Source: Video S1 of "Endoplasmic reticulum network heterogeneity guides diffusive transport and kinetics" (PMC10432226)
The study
The authors image the peripheral ER, a web of tubules joined at junctions, in living cultured COS7 cells, and compare the movement of ER proteins with computer simulations of diffusing particles on network shapes extracted from the images.

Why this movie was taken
It is the example photoactivation experiment. The cell expresses PAGFP_Calnexin (green), an ER membrane protein whose tag becomes fluorescent after 405-nm light, and mCherry_KDEL (red), an ER luminal marker showing the network. A single pulse is applied to a 3 x 3 µm square at the centre of the frame. The drawn ring (inner radius 3.5 µm, outer 6 µm) is split into 10 coloured wedges, the regions measured; the wedge colours are only labels. Confocal imaging, single panel, 0.629 s per frame; printed clock 0 to 18 s. The clock may start before the pulse. Scale bar 5 µm. The paper does not explain the black area at lower right.

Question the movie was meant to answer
After activation at one site, where does the green signal go over time, and how does it compare between wedges at equal distance?

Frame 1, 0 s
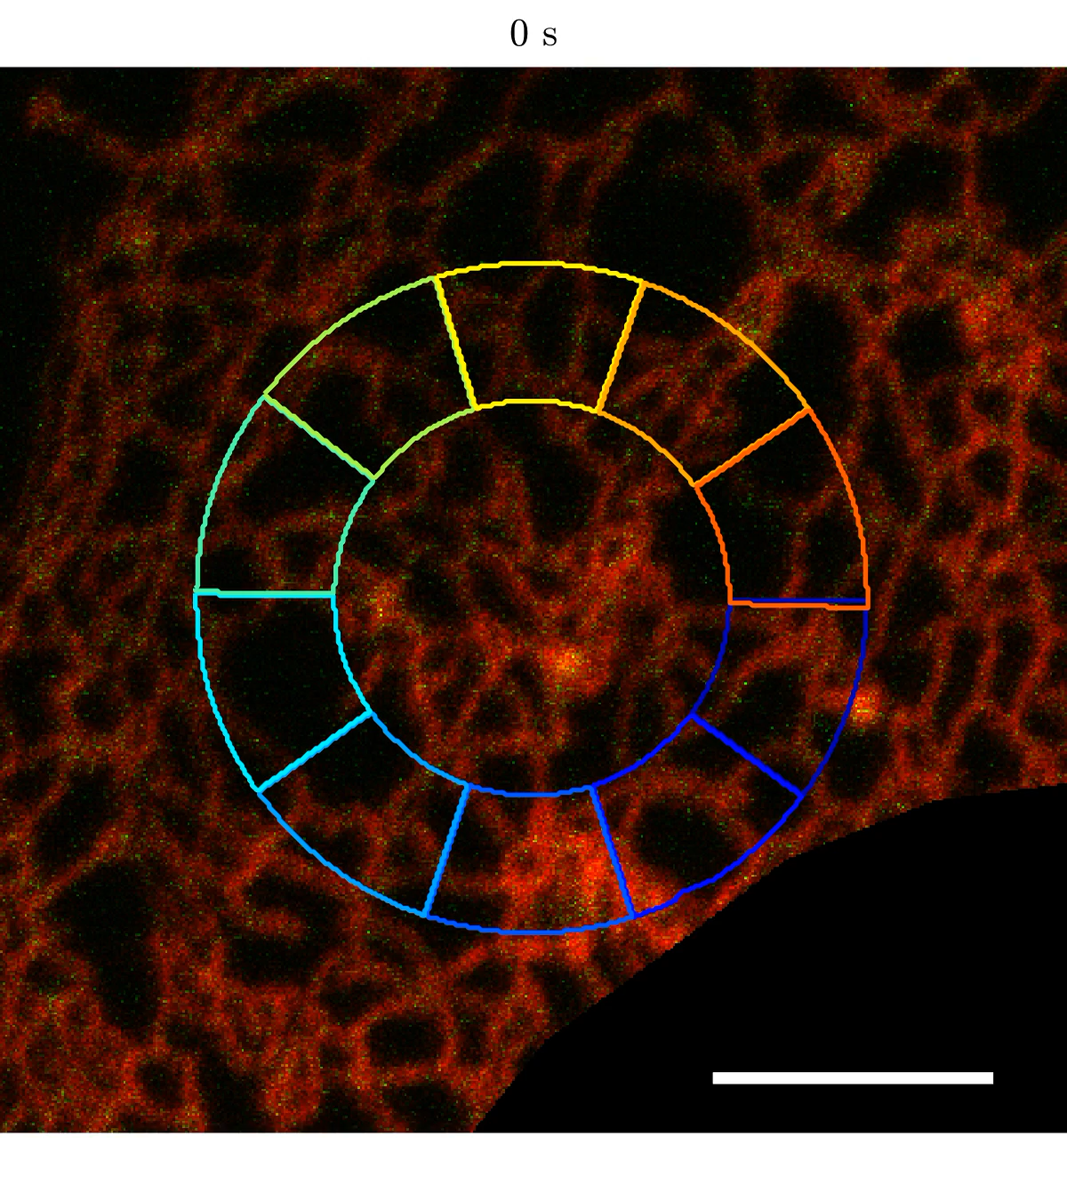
The peripheral ER of this COS7 cell is one continuous membrane: tubules joined at junctions, mostly three-way, enclosing a shared lumen. mCherry_KDEL fills that lumen and shows tubules surrounding cytosol-filled gaps of very different sizes. Calnexin, a single-pass transmembrane chaperone that helps glycoproteins fold, is confined to the membrane, so to travel it must follow the tubules and detour around gaps. Such proteins are known to move in the ER largely by diffusion, though tubule movements and flows may contribute. The pulse will switch on PAGFP only on calnexin inside the central square, making a local cohort whose spread can be followed. If connectivity shapes transport, wedges at equal distance should receive it at different times and in different amounts.

That cohort is not yet visible: PAGFP signal is only faint speckle that follows mCherry_KDEL closely over the whole network, with no bright central square. It is probably dim unactivated tag or some mCherry bleed-through, and sets the background for later comparisons. The terrain is already uneven. The activation site lies in a fine, dense mesh; some wedges are crossed by a few tubules around wide gaps, while one close to the black area is almost filled by a dense patch, perhaps a small sheet or tightly packed tubules. The black area cuts sharply across dense ER and lacks even the faint background seen in cytosolic gaps, so it was masked out, perhaps around the nucleus.

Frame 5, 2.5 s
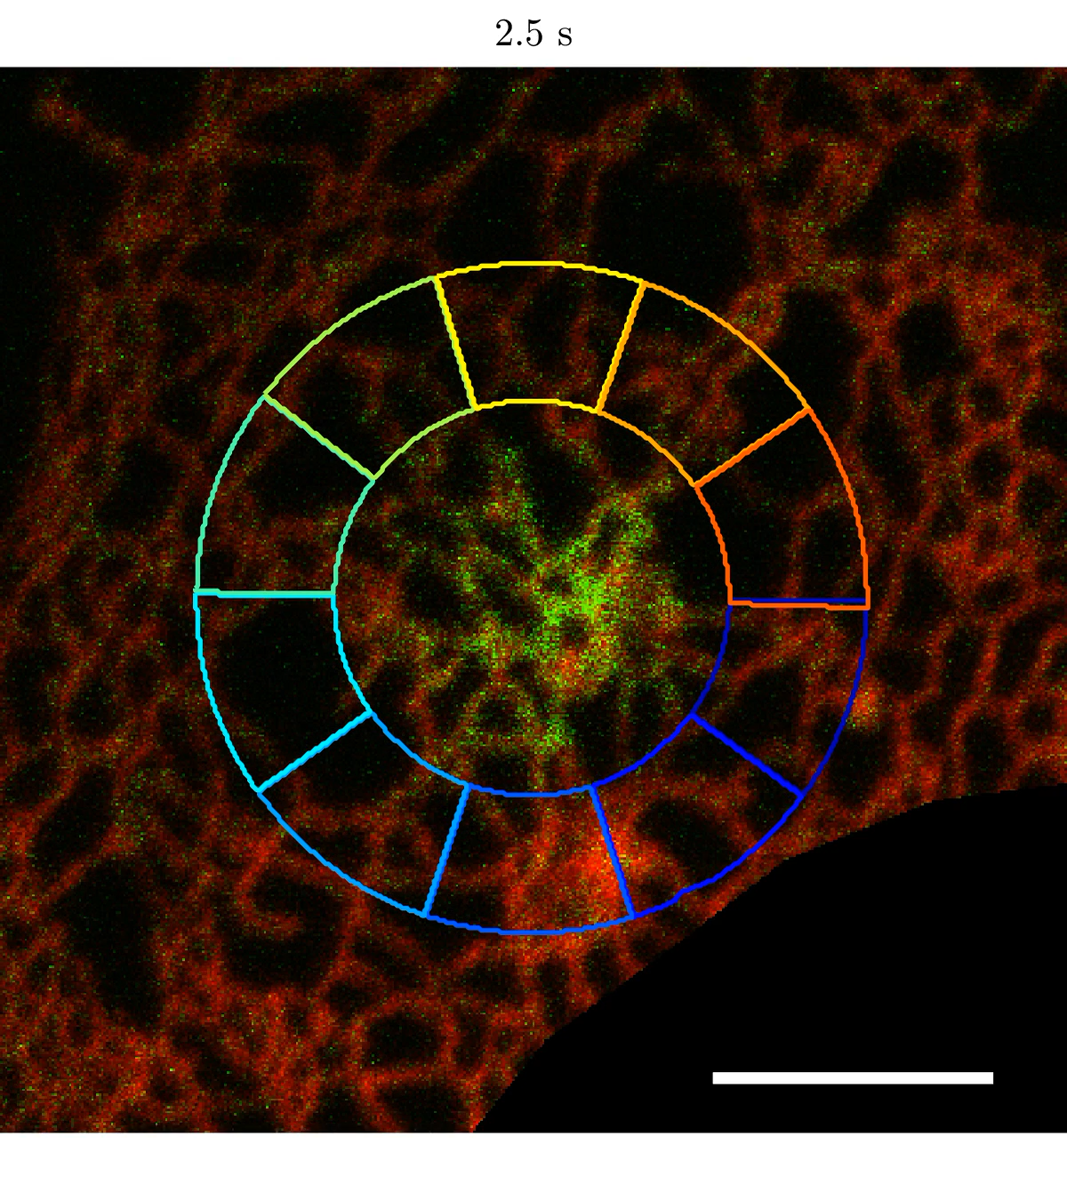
The pulse has created the cohort, and activated calnexin is now spreading outward through the ER membrane. PAGFP is brightest at 0.63 s, when it already reaches beyond the nominal 3 µm square. Fast early diffusion could explain this, since ER membrane proteins elsewhere diffuse at tenths to about 1 µm²/s, but stray activating light could also contribute.

By 2.5 s the centre has dimmed while fainter signal appears farther along surrounding tubules, as expected if the cohort is diluting into more membrane; some bleaching may add to the loss. Calnexin follows the tubules marked by mCherry_KDEL and leaves the cytosolic gaps dark. Because that network largely keeps its layout, most spread is probably protein moving within existing tubules rather than tubules carrying it.

The cohort is lopsided, strongest in the dense mesh on the side away from the widest gap. From there a thick strand leads to the ring's inner edge, and the fine-meshed wedge at its end is already being supplied: PAGFP there is about a fifth above its pre-pulse level at 2.5 s, mostly in the wedge's inner half. A thin tubule toward the dense patch also carries faint signal to the inner edge, but the wide-gap wedge and the sparse wedge across from it show no clear rise yet.

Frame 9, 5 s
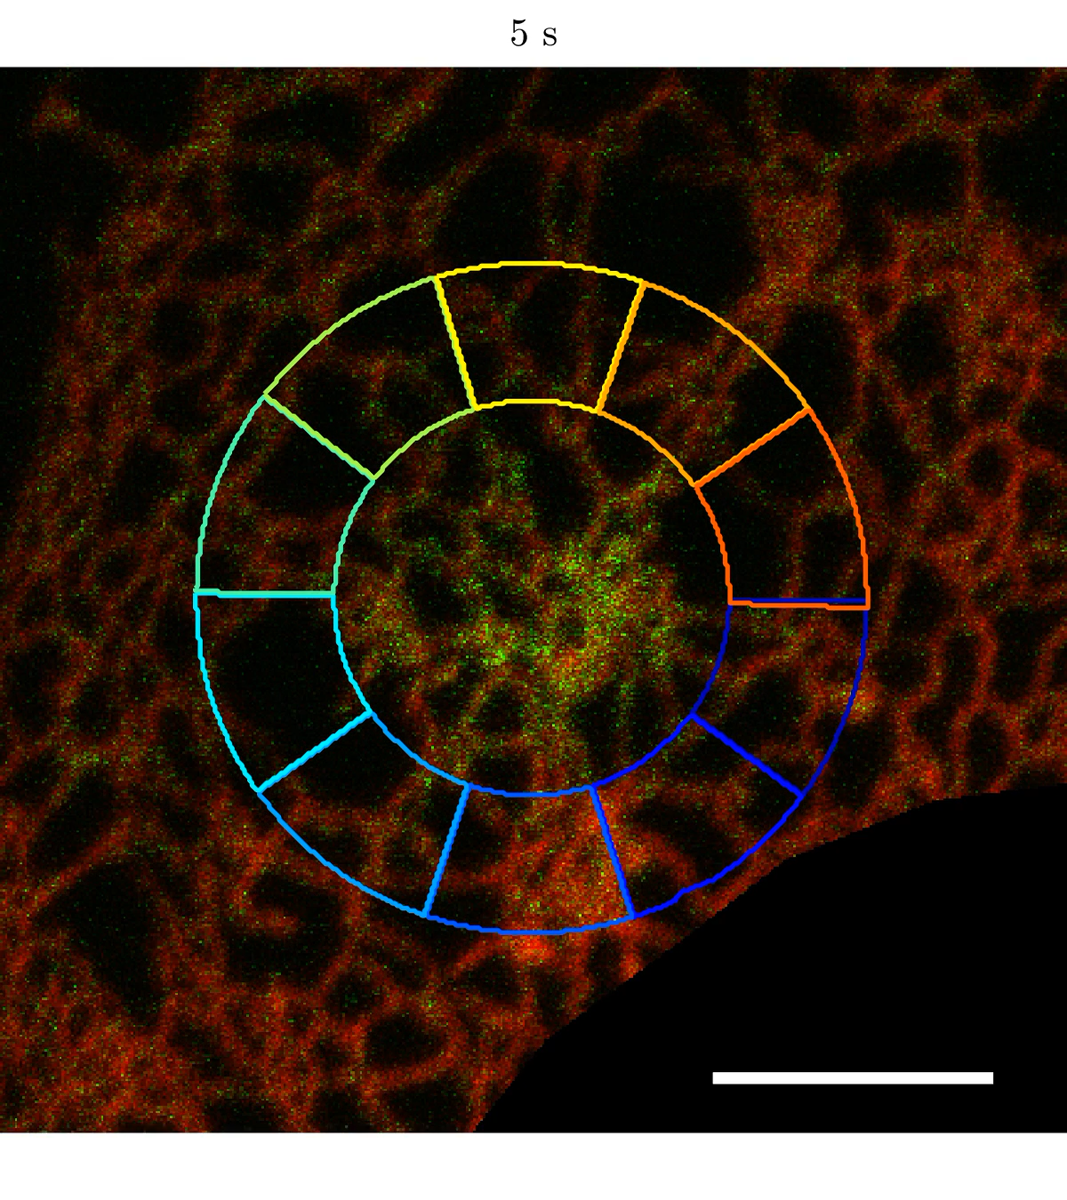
Activated calnexin is evening out through the central mesh and entering the ring. The sharp PAGFP peak near the centre fades between 2.5 and 5 s, while tubules farther out, including those toward the left inner edge and the dense patch, carry more of the signal. This gradual flattening fits diffusion: at an assumed 0.5 µm²/s, a membrane protein would typically spread about 3 µm in this time, though detours would slow its outward progress.

Tubule routes still shape the spread, and the wedges now differ. Averaged over the ring, PAGFP stands almost a fifth above its pre-pulse level. The fine-meshed wedge has already levelled off, having filled by about 3 s; the wedge between the dense patch and the masked area peaks near 4 s; and the dense-patch wedge climbs to about a quarter above background by 5 s, led by its inner half. The wide-gap wedge gains little and the sparse wedge across from it stays near background. Well-connected wedges are therefore being supplied first.

The dense patch dims only as much as mCherry_KDEL does over the whole field, which fits bleaching, but slit-like cytosolic gaps appear in it from about 3 s, so the ER there is probably remodelling locally. Most surrounding tubules keep their connections, so protein movement still explains most of the spread.

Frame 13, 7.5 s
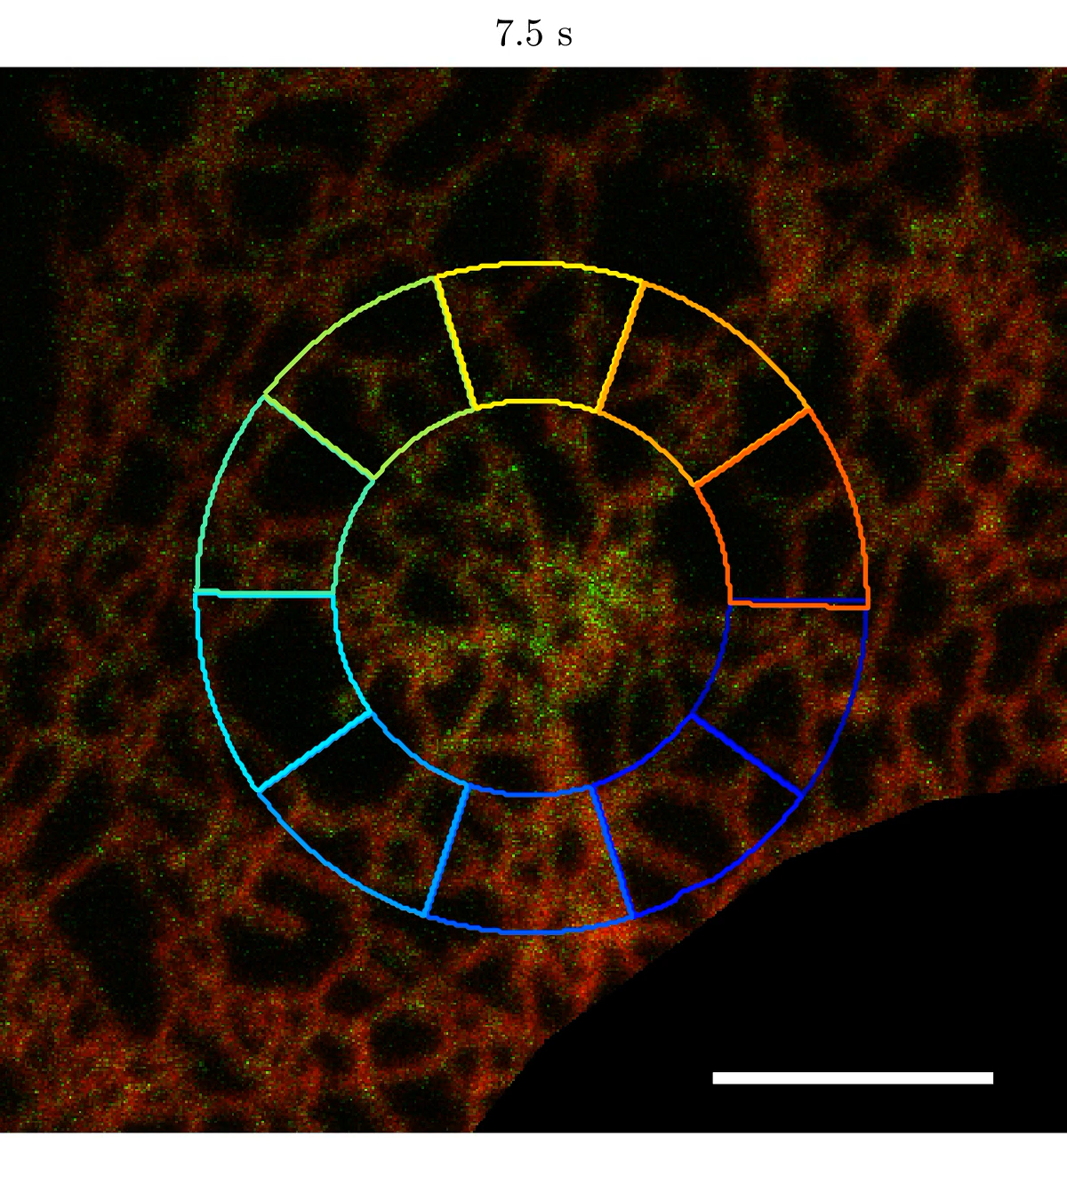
Activated calnexin keeps thinning out at the centre while its leading part passes through the ring into the network beyond. PAGFP above background in the activation square falls by about a third, as ideal two-dimensional diffusion predicts, and lingers on the side it favoured earlier. The ring as a whole stops gaining after about 5 to 6 s, so calnexin is now probably leaving it about as fast as it enters, while signal 6 to 8 µm out begins to rise. No bright front appears, as expected for diffusion: a disc out to the ring's outer edge has about 12 times the area of the activation square, so even without bleaching the arriving protein is heavily diluted. The dense-patch wedge reaches an early maximum near 5 to 6 s and then slips back slightly. The wide-gap wedge stays almost empty, having little membrane to receive calnexin.

The dense patch opens into a mesh as small cytosolic gaps appear and become clearer by 6.9 s. Nearby tubules stay sharp, so local remodelling now seems likelier than defocus: probably a sheet fenestrating or packed tubules separating. Calnexin's routes there are therefore changing during the measurement.

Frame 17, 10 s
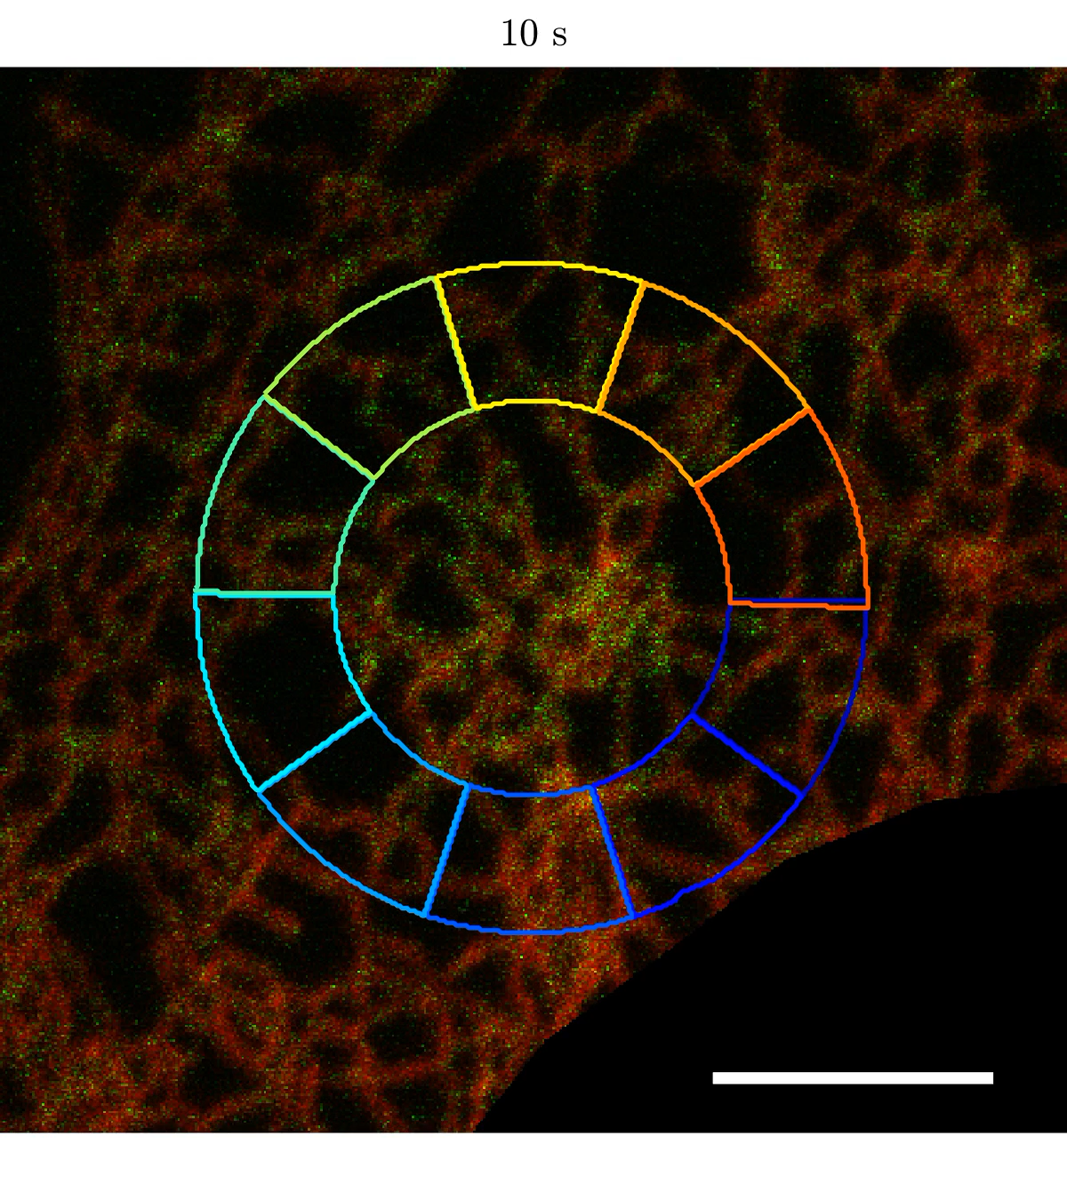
Activated calnexin is still draining from the central mesh, but more slowly because its concentration gradients are now shallow. In ideal two-dimensional diffusion the peak falls roughly as one over time, or only about a quarter across this interval. PAGFP above background in the activation square falls by about that much and spreads more evenly over the inner disc, keeping its bias toward the side away from the widest gap. The ring average stays level while signal outside it keeps climbing, so calnexin is now mainly passing through. In the dense-patch wedge the inner half, where strands from the site enter, holds PAGFP about a third above its pre-pulse level, while the outer half has fallen back to background. The wedge just beyond the wide gap, on the side away from the dense patch, fills more slowly and is highest around 10 s.

The dense patch largely closes up again from 8.2 s, its small gaps giving way to more continuous lumen. Reversible fenestration or shifting packed tubules would explain this, though slight focus change remains possible. Inside the ring, tubules on the patch-facing side rearrange into clearer small polygons by 10 s, so calnexin's local routes shift within seconds while the wider network persists.

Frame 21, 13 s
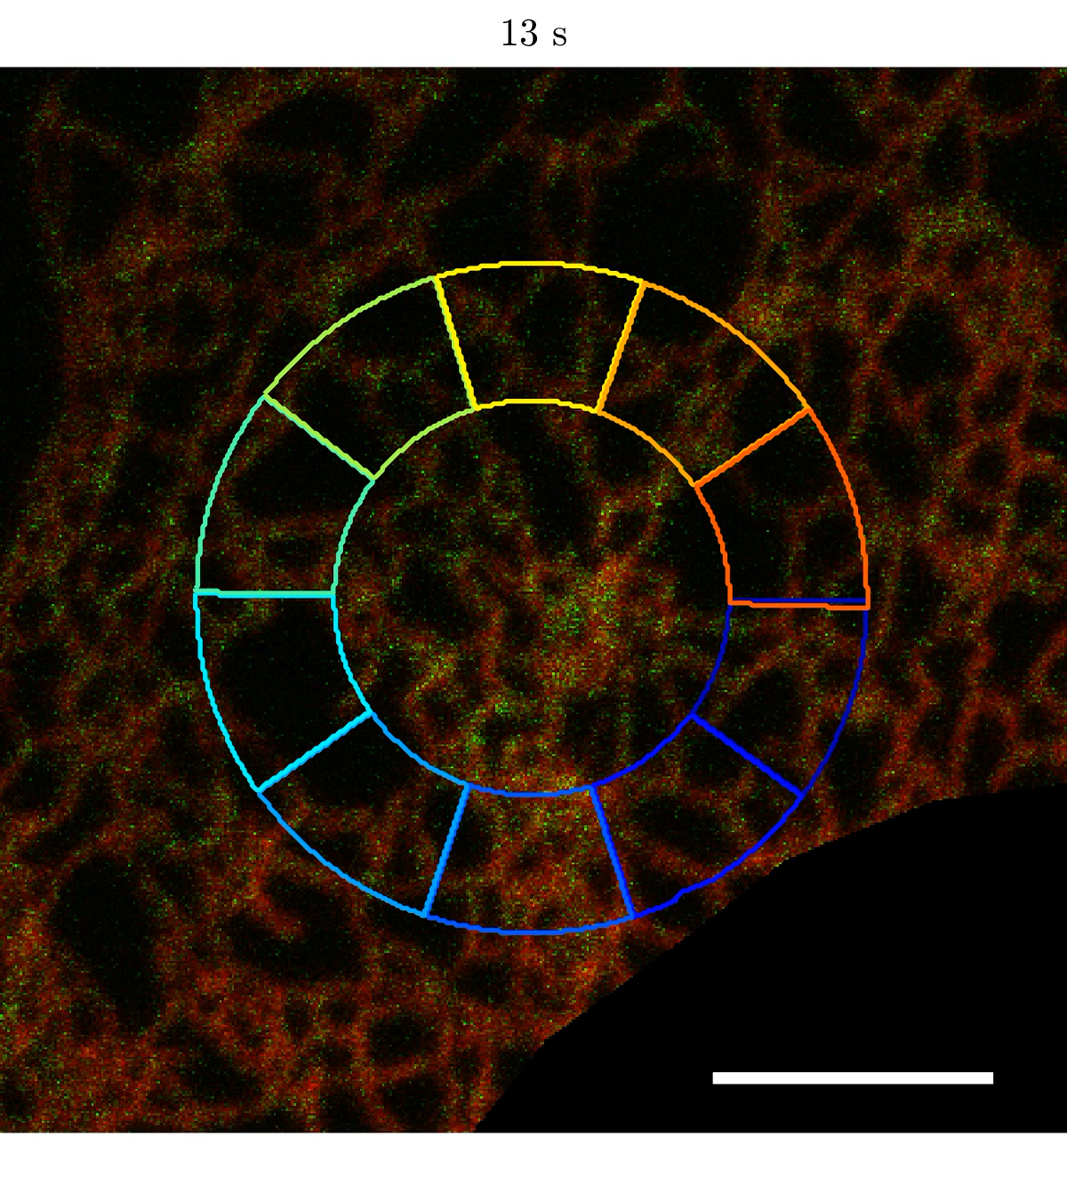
Activated calnexin continues to dilute through the central mesh, while the dense-patch wedge brightens a second time and the sparsest side of the ring begins to receive signal. PAGFP near the activation site weakens, especially after 11 s, while by 12 to 13 s a modest signal lies along the membrane just inside the dense-patch wedge. That wedge regains about the level it had at 5 to 6 s, and mCherry_KDEL in its inner half holds steady while the field fades, so membrane gathering there may contribute as much as new arrival. In the sparse wedge across from the wide gap, PAGFP first rises above background after about 10 s, and only in its outer half; calnexin probably reached it by a detour through the network beyond. At the assumed 0.5 µm²/s, unobstructed spread would be about 5 µm by now, so arrival this late fits a longer route. The wide-gap wedge remains nearly empty.

The dense patch opens again: its continuous lumen at 10 s gives way around 11 to 12 s to small rounded gaps between tubules, still partly present at 13 s. These gaps lie elsewhere in the patch than those at 7 s, which favours tubules shifting or holes moving in a sheet over one hole reopening. Just outside the ring, a blind-ended tubule keeps projecting into a large gap; calnexin entering it would have to diffuse back out.

